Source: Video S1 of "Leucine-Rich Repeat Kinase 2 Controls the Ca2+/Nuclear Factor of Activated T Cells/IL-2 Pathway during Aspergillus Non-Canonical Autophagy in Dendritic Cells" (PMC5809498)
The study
The authors expose mouse dendritic cells to the fungus Aspergillus fumigatus in culture and examine the protein LRRK2, autophagy-related processes and the NFAT/IL-2 signalling pathway.

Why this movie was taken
Still images of fixed cells gave only snapshots of contact between cells and fungus, so live cells were filmed. Bone marrow-derived dendritic cells (BMDCs) were given swollen conidia (spores pre-incubated in growth medium for 4 h at 37°C). Single bright-field view, no fluorescent marker; EVOS FL Auto system, 40x objective according to the methods. Images were taken every 2 min over 1 h and played at 4 frames/s. The file has more distinct frames than that schedule would give, and the video was edited, so time per file frame is uncertain. No clock or scale bar is evident in the two frames checked. A white circle is drawn on the first frame; its meaning is not stated. The methods mention Rubicon-knockdown and control (scramble) BMDCs for time-lapse imaging; the caption names no such treatment, so the condition here is unsure.

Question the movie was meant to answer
How do the dendritic cells and the swollen conidia interact over the imaging period?

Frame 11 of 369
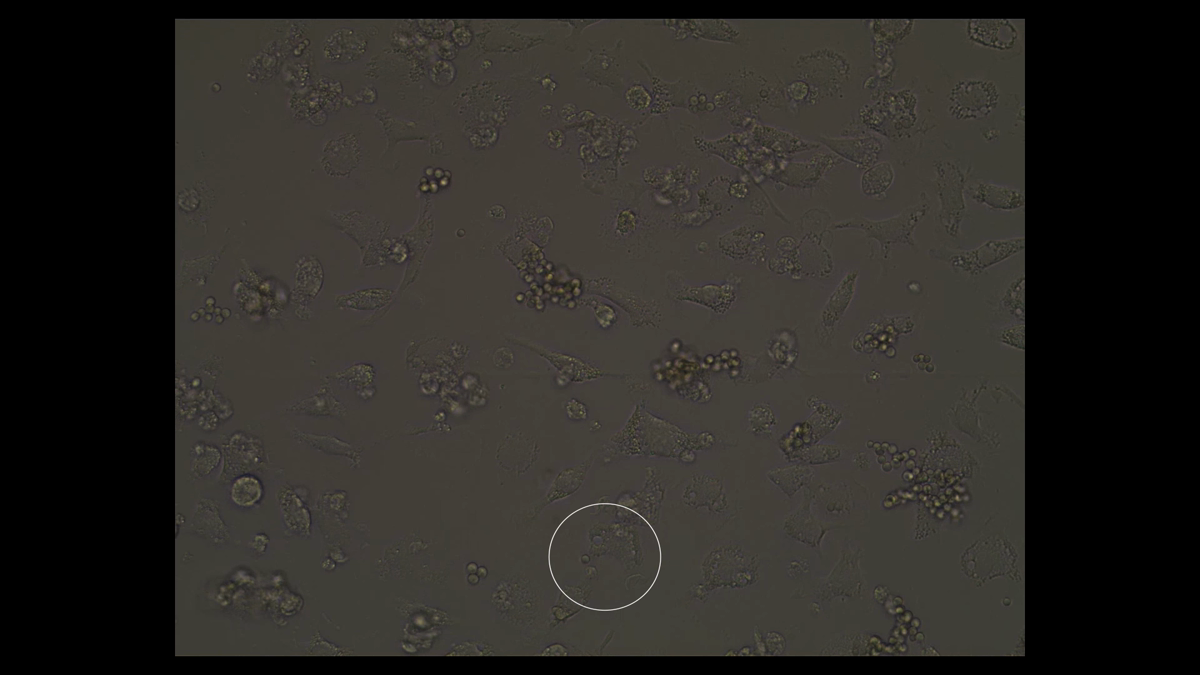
Mouse dendritic cells are sharing a dish with *Aspergillus fumigatus* conidia, and many are already in contact with them. The dendritic cells are the flat or spindle-shaped granular bodies, some with long processes; a few are rounded. The conidia are the smooth, refractile spheres, mostly in clumps. In other work, swelling degrades the spore's rodlet layer and exposes β-glucan, which Dectin-1 binds (PMC4404911), and raises wall α-1,3-glucan several-fold (PMC9964227), which may help swollen spores stick together. These spores can induce Rubicon-dependent LC3-associated phagocytosis (PMC4757664). NFAT activation needs phagocytosis, but in macrophages this fungus used a TLR9 and BTK route rather than Dectin-1 (PMC4364943), so the receptor at work here is open.

The movie can test whether cells move to spores, hold them, and take them in before they germinate. It cannot report LRRK2 or NFAT.

The encounter is under way but incomplete. One granular cell lies against about ten spores, while five spores beside it have no obvious cell attached. Another cell already has a thin process against a small bunch, and a rounded cell has a thin veil of membrane spread to the outer end of the central chain. The authors' circle marks a single spore just off the edge of a spread cell. Bright field cannot settle which clustered spores are internal. I see no clear hyphae.

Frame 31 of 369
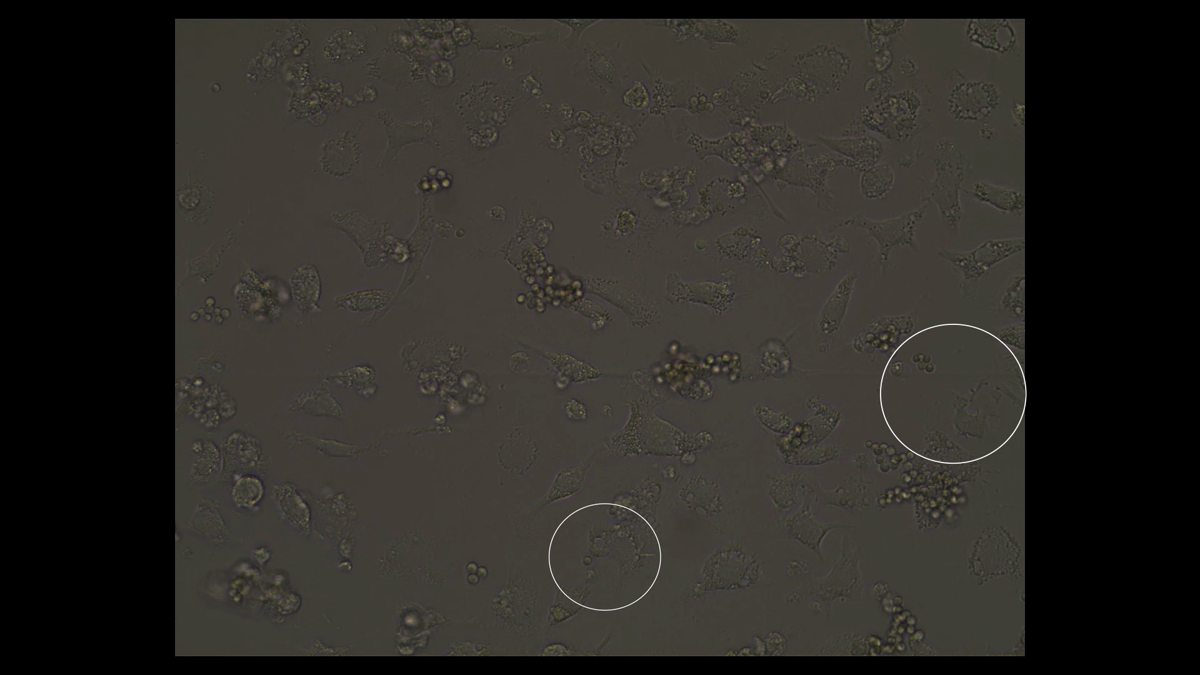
The dendritic cells are doing most of the moving while the clumped spores keep their places, so contact depends largely on cells crawling and extending membrane. A rounded granular cell beside a spore cluster already held by its neighbours becomes pear-shaped and then oval, and its end meets that group. Such elongation probably reflects actin polymerising at the front; whether it is drawn by the fungus or simply wandering cannot be told from one cell.

Single spores are less settled. In the area circled first, the lone spore stays just off the margin of its spread cell. A second one appears beside a large vacuolated dendritic cell next door and is then pressed against its margin, the first step of a possible capture; it may have settled from the medium or been drawn in.

The isolated group of five spores keeps its arrangement, still without an obvious attached dendritic cell. A very thin, spread cell nearby reshapes its ruffled margin on the side facing them, and the authors have newly circled this area, but a gap remains. A small granular body also shifts toward the five; it could be a cell fragment drifting.

Large clumps remain intact and no germ tubes are evident, so uptake of whole aggregates is not demonstrated.

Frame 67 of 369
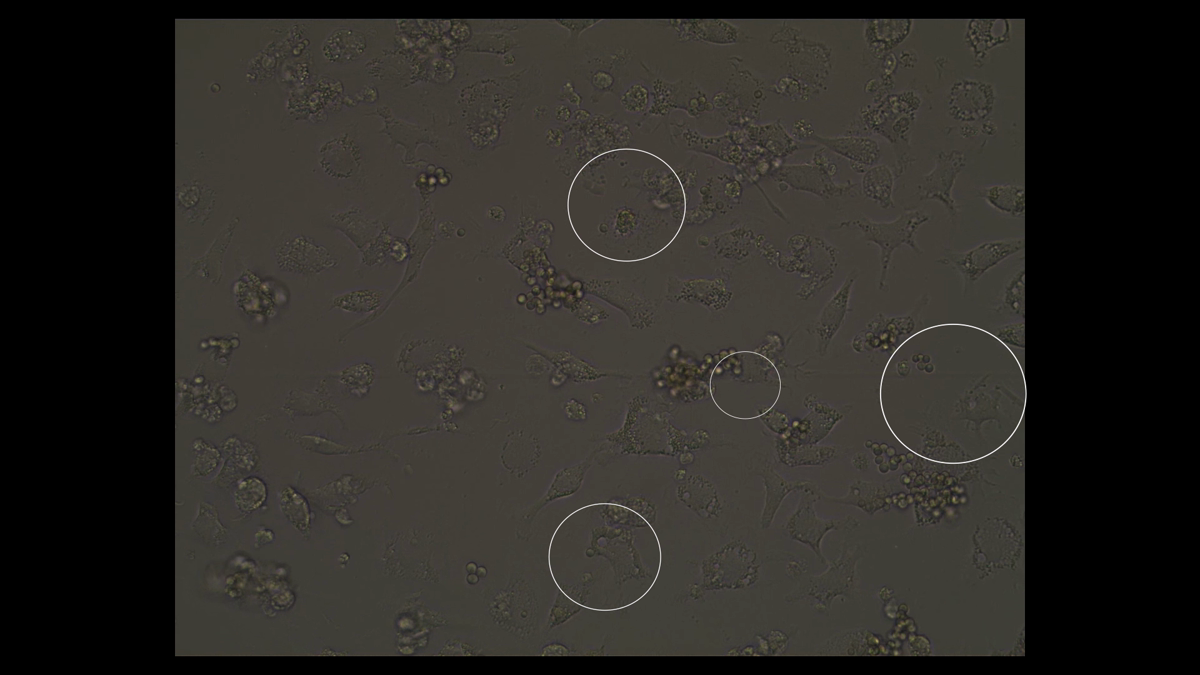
A thin dendritic cell near the edge of the culture, opposite the five spores, captures a whole group of conidia. Its leading edge lies a few spore diameters from a loose group of about eight. The group first shifts toward it across a visible gap, then lands against the edge and packs into a row, having moved two to three spore diameters. Membrane too thin to see, pulled back by actomyosin, probably dragged the spores; local flow could explain the first shift but less easily the packing against the cell.

The rounded cell by the central chain is already linked to it by a veil of membrane and brings its body closer. The cell elongates and the gap between its granular body and the outermost spores shrinks by about a third, to roughly one and a half spore diameters. Its longer spikes point away from the spores, so they are anchors or exploring processes rather than the capturing edge.

A spread cell also sends ruffled membrane down to the far side of the small bunch already held by a neighbour.

The five isolated spores keep their arrangement. The small granular body is closer to them, while the circled spread cell has drawn into an angular shape without closing the gap. Uptake is not shown, and no germ tubes are evident.

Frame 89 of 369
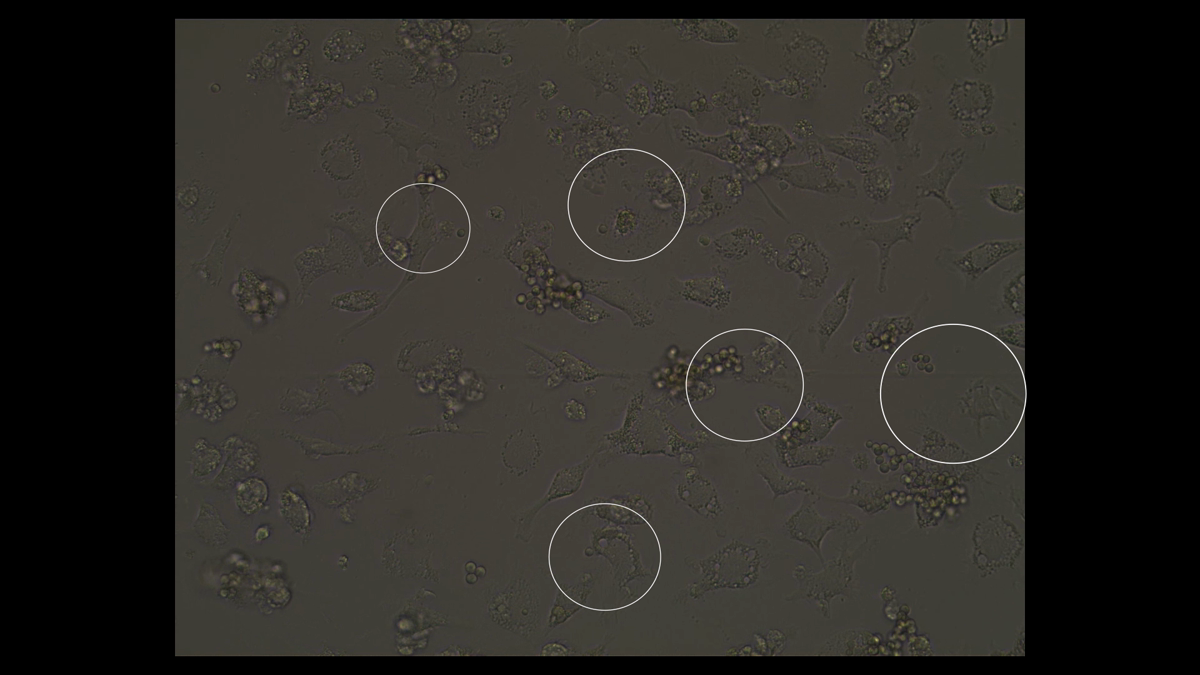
A second dendritic cell reaches a small spore bunch that another cell already holds, so one aggregate is now gripped from two sides. The first cell keeps its thin granular process against the near side, as it has since the start. Granular membrane from a spread cell beyond now sits on the far side, and the outer spores fold in, making the bunch more compact. Adhesion from both cells, with some pulling, probably explains this; the authors' new circle lies over the first cell. No spore visibly enters either one.

The dendritic cell beside the central chain changes little. Its rounded, refractile end flattens slightly and its body edges a little closer, still joined to the outer spores by the thin veil, while the chain keeps its shape. The cell is therefore moving up to the spores rather than pulling them in.

The five isolated spores and the granular body beside them hold position. Each camera image stays on screen for about a dozen file frames, and only one new image appears here, so this near-stillness covers a very short time and does not show that any cell has stopped. No germ tubes are evident.

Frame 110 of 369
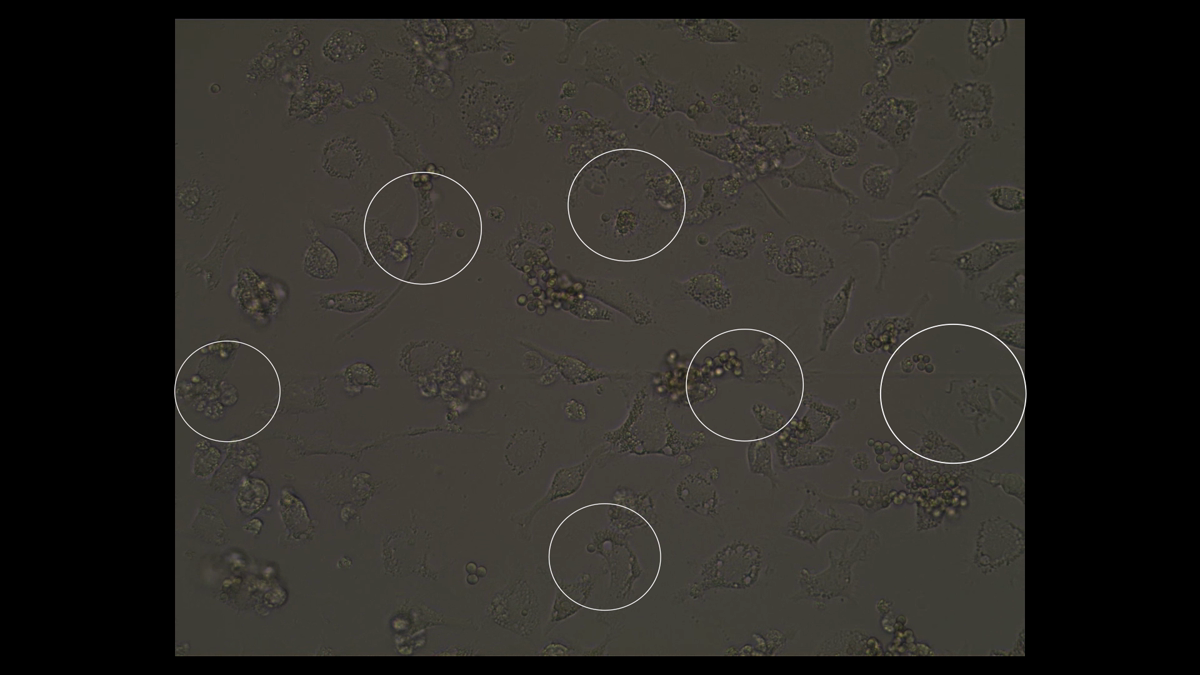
Two dendritic cells are consolidating their hold on the same small spore bunch. The process of the circled cell fills with granules and widens, while the spores draw together over its tip. The cell on the far side gives up its broad, spread shape and becomes a spindle whose end is planted on the bunch. Adhesion, cytoplasm flowing into the process and traction from both sides probably explain this; no spore visibly passes inside. A smooth disc about the size of a spore lies within the circled cell, but it could be its nucleus, a vacuole or an earlier meal.

Motility is not always aimed at fungus. A spread neighbour without obvious spores first becomes kite-shaped, then rounds up, consistent with actomyosin contraction and loss of adhesion.

The small granular body has now closed its gap with the five spores, which keep their places. Its stop-and-go progress makes a small motile cell somewhat more plausible, though drift remains possible. The nearby spread cell also pushes its margin toward them without arriving.

The thin cell that captured a row of spores, now circled by the authors, keeps them at its edge. The central chain is little changed, and I see no germ tubes.

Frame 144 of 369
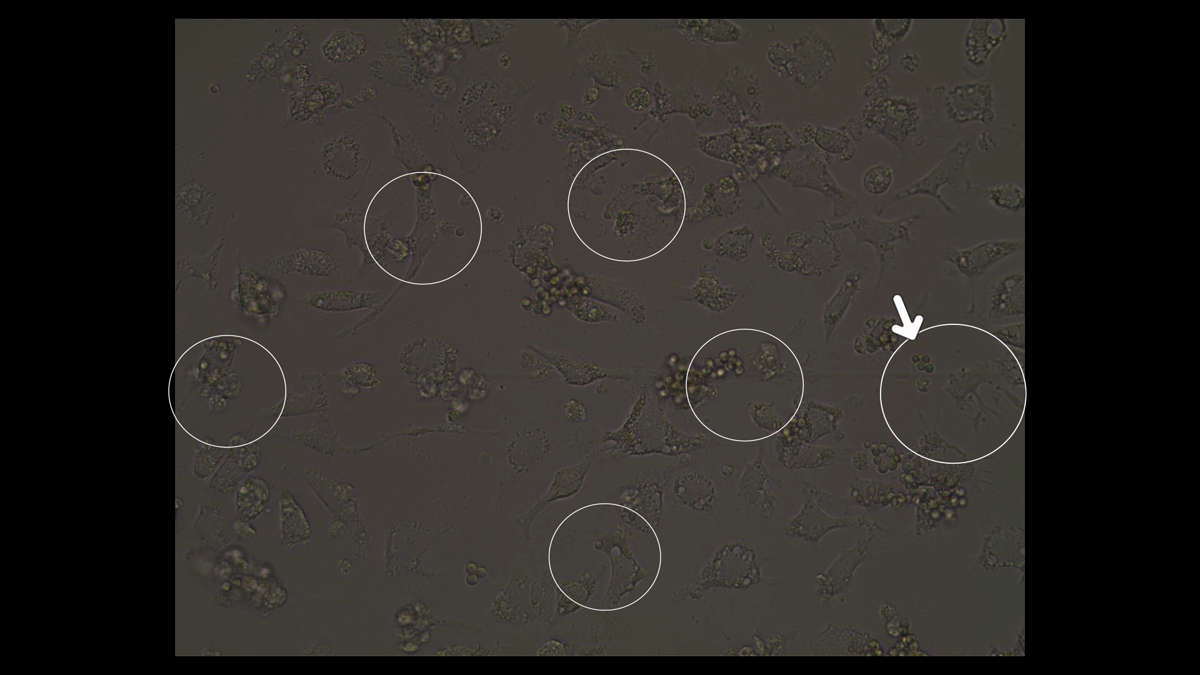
A dendritic cell reaches out and touches a single spore in one of the circled areas. The spore had been wandering beside a dark granular body. A clump of cells nearby puts out a thin process that lengthens over the interval, and by the end its tip lies on the spore. Actin polymerisation probably drives the reach, and the first touch comes from fine membrane well ahead of the cell body.

Contact does not always lead to capture. The small granular body at the five spores rests against one side of them, then slips around the group and ends just off its other side, and the spores do not follow. A small motile cell could be probing and letting go, though drift or a thin membrane tether remains possible. The spread dendritic cell pushes its ruffled margin further toward these spores, but a gap remains.

A cell that has captured spores also contracts: the thin cell holding a row at its edge shortens, and the granular mass behind it moves up while the row stays in place.

In the large vacuolated cell that had a spore pressed to its margin, a dark, spore-sized disc now lies inside the outline. Uptake is likely, though a spore above or below the cell would look similar. No germ tubes are evident.

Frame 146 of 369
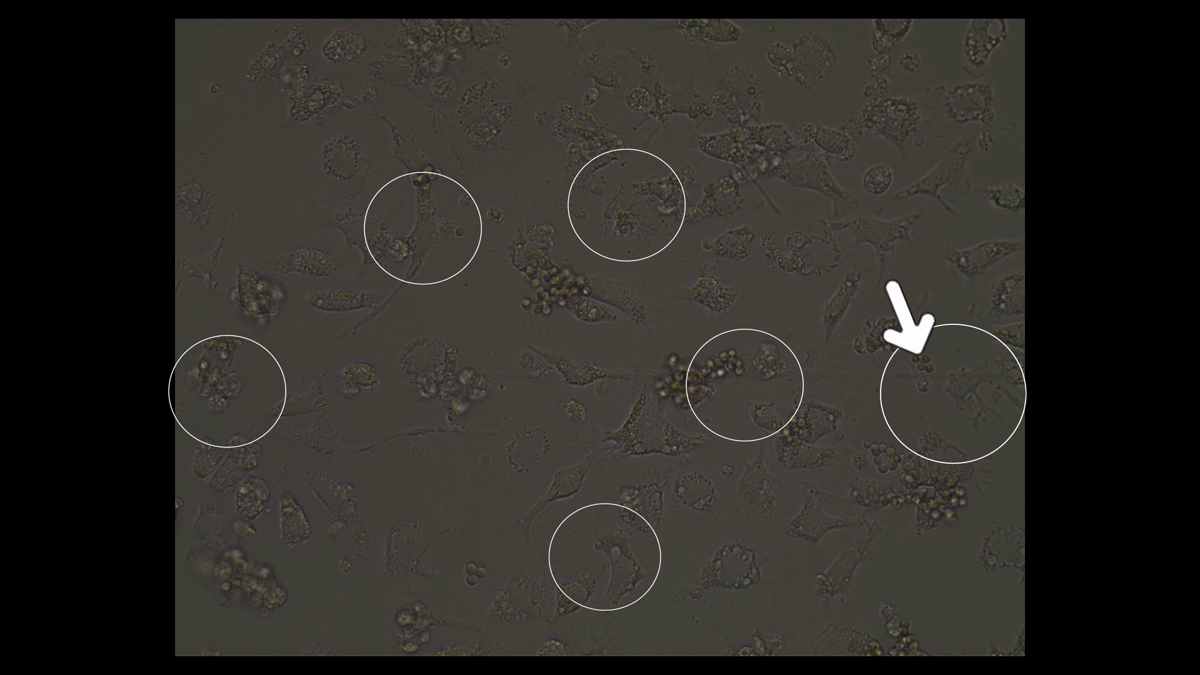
The dendritic cells and conidia do not change here, because this short interval falls within a single camera image, held on screen while the authors' arrow grows to point at the five spores. The stillness therefore says nothing about whether the cells have paused or whether adhesion has stabilised.

What the moment does show is a spore group that no dendritic cell has evidently captured, close to a ten-spore cluster that a cell already holds. The ruffled dendritic cell has still not reached the five, and the small granular body stays just off them with a clear gap. The body is rounder and somewhat wider than a single spore, with a textured interior, which fits a small rounded cell or cell fragment better than another conidium, though bright field cannot settle this.

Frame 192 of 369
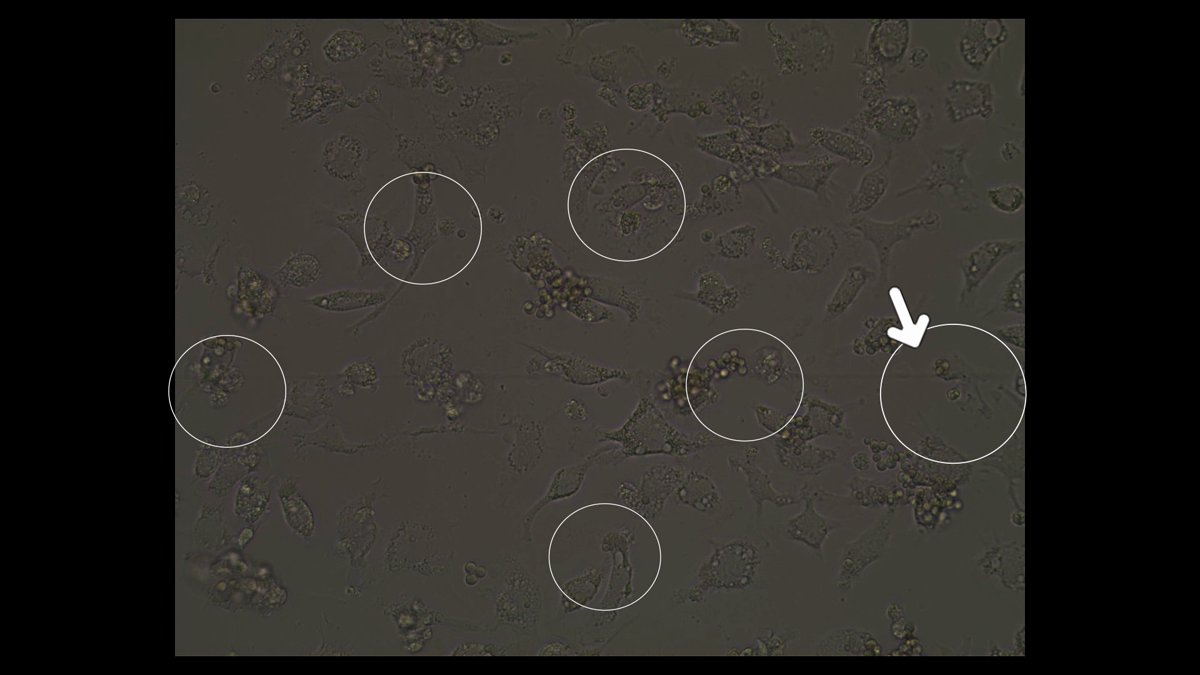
The ruffled dendritic cell has finally made contact with the five isolated spores and appears to be pulling them in. Its thin margin creeps up to the group while the spores stay in place. Then, from one camera image to the next, about two minutes on the stated schedule, the spores jump about two spore diameters toward the cell and pack into a tight bunch at the end of a narrow process. Adhesion followed by actomyosin retraction of the extended membrane probably explains this reach-then-pull sequence. The spores still have separate outlines, so this shows capture and transport rather than engulfment. The granular body rests against the spores, jumps the same distance with them, then parts from them slightly. The shared jump suggests a common membrane or tether, although local flow is not excluded.

The single spore touched by a thin process goes further. The dendritic cell's broad granular front moves up behind the process, the spore shifts about one diameter toward it, and by the end the spore lies within the cell's front edge. This looks like engulfment, although bright field cannot exclude a spore lying over or under the cell.

Elsewhere, a rounded dendritic cell with no obvious spores spreads into a teardrop and then a spindle. No germ tubes are evident.

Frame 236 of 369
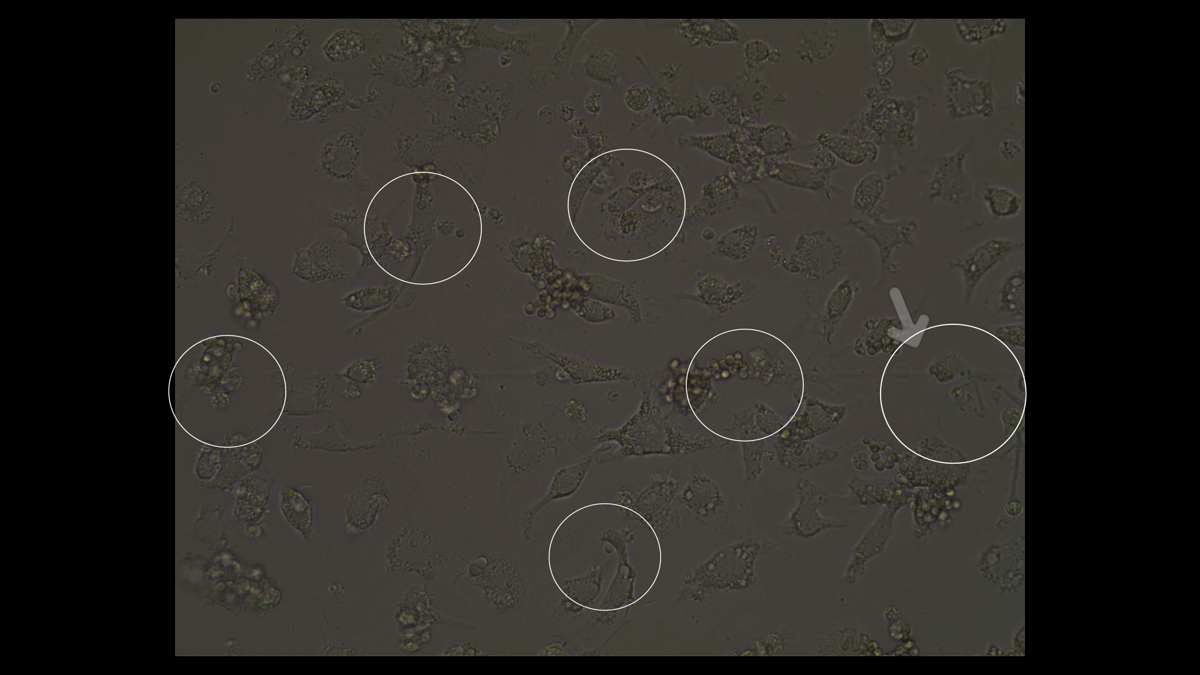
The dendritic cell that captured the five spores is now bringing its own body to them, rather than reeling them further in. Early in the interval the narrow process beside the spores gives way to a broad, granular lobe along one side of the group. The spores then shift only slightly and loosen from a tight bunch into a short double row. Actin-driven spreading and cytoplasmic flow into the held process probably produce this, enlarging the contact as a step toward uptake. Their outlines remain distinct, so closure of a phagocytic cup is not shown.

Another reach-and-grip occurs far from there. A vacuolated dendritic cell arrives at a free trio of spores, which shifts a little less than one spore diameter and turns as contact is made; one spore then lies partly under the cell's granular margin.

The single spore that a cell's front had enclosed stays inside the outline as that cell keeps moving its edge, which supports uptake. By contrast, the lone spore in the area circled first, which had overlapped its cell's lobe, now sits clear beneath it, so overlap alone does not prove uptake.

The dendritic cell by the central chain closes its last small gap to the outermost spores. A three-armed cell and a rod-shaped cell keep remodelling. No germ tubes are evident.

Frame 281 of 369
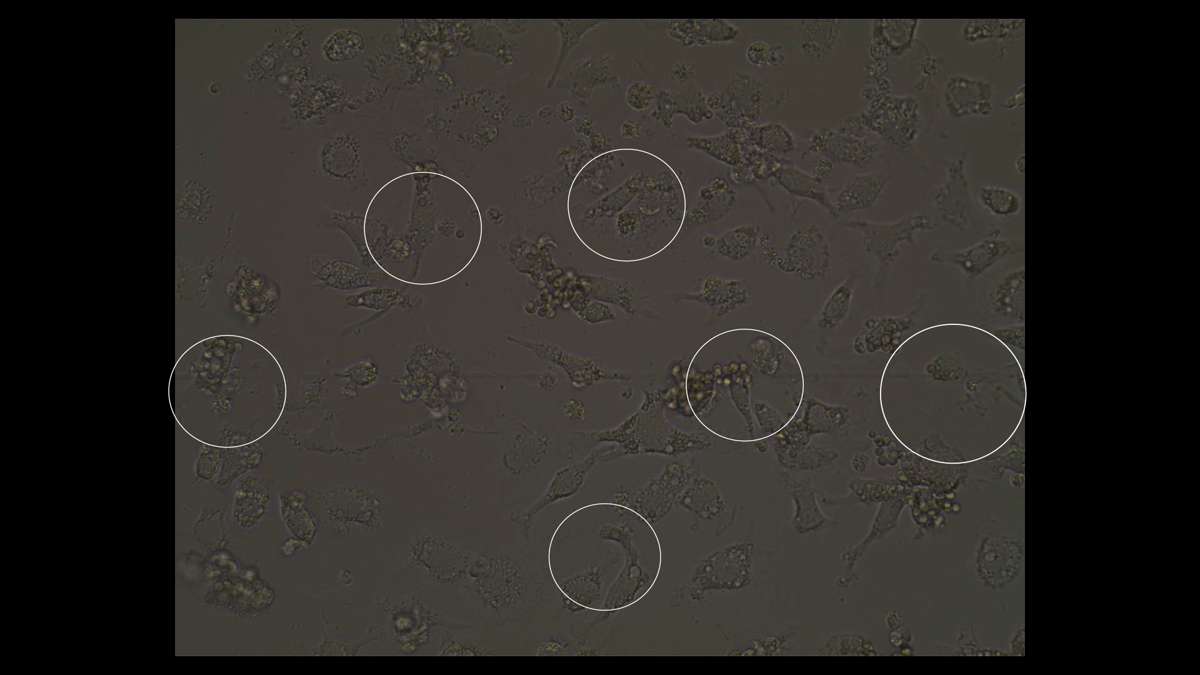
A dendritic cell takes in a single spore in the area circled first, the clearest uptake so far. The spore lies free beneath the cell's curved granular lobe, is then pressed into the lobe's underside, and in the next image has gone from outside while a round, spore-sized disc lies within the lobe. The passage takes about two camera images, a few minutes on the stated schedule. Actin-driven closure of membrane around a held spore would produce this; a spore sliding over or under the lobe is the main alternative.

A second dendritic cell has reached the central spore chain. It crawls up from below with a broad, ruffled front, narrows, and plants its tip among the outer spores, which fold down toward it. Meanwhile the cell at the chain's outer end backs off after touching, so its contact was not firm. Protrusion followed by adhesion and traction probably explains the newcomer's behaviour; whether spore-derived cues guided it is unknown.

The ten-spore cell keeps a long-standing thin process on the side away from most of its spores. The five captured spores stay beside their granular lobe with outlines still visible, while the granular body lies farther off, so their internalisation is unresolved. No germ tubes are evident.

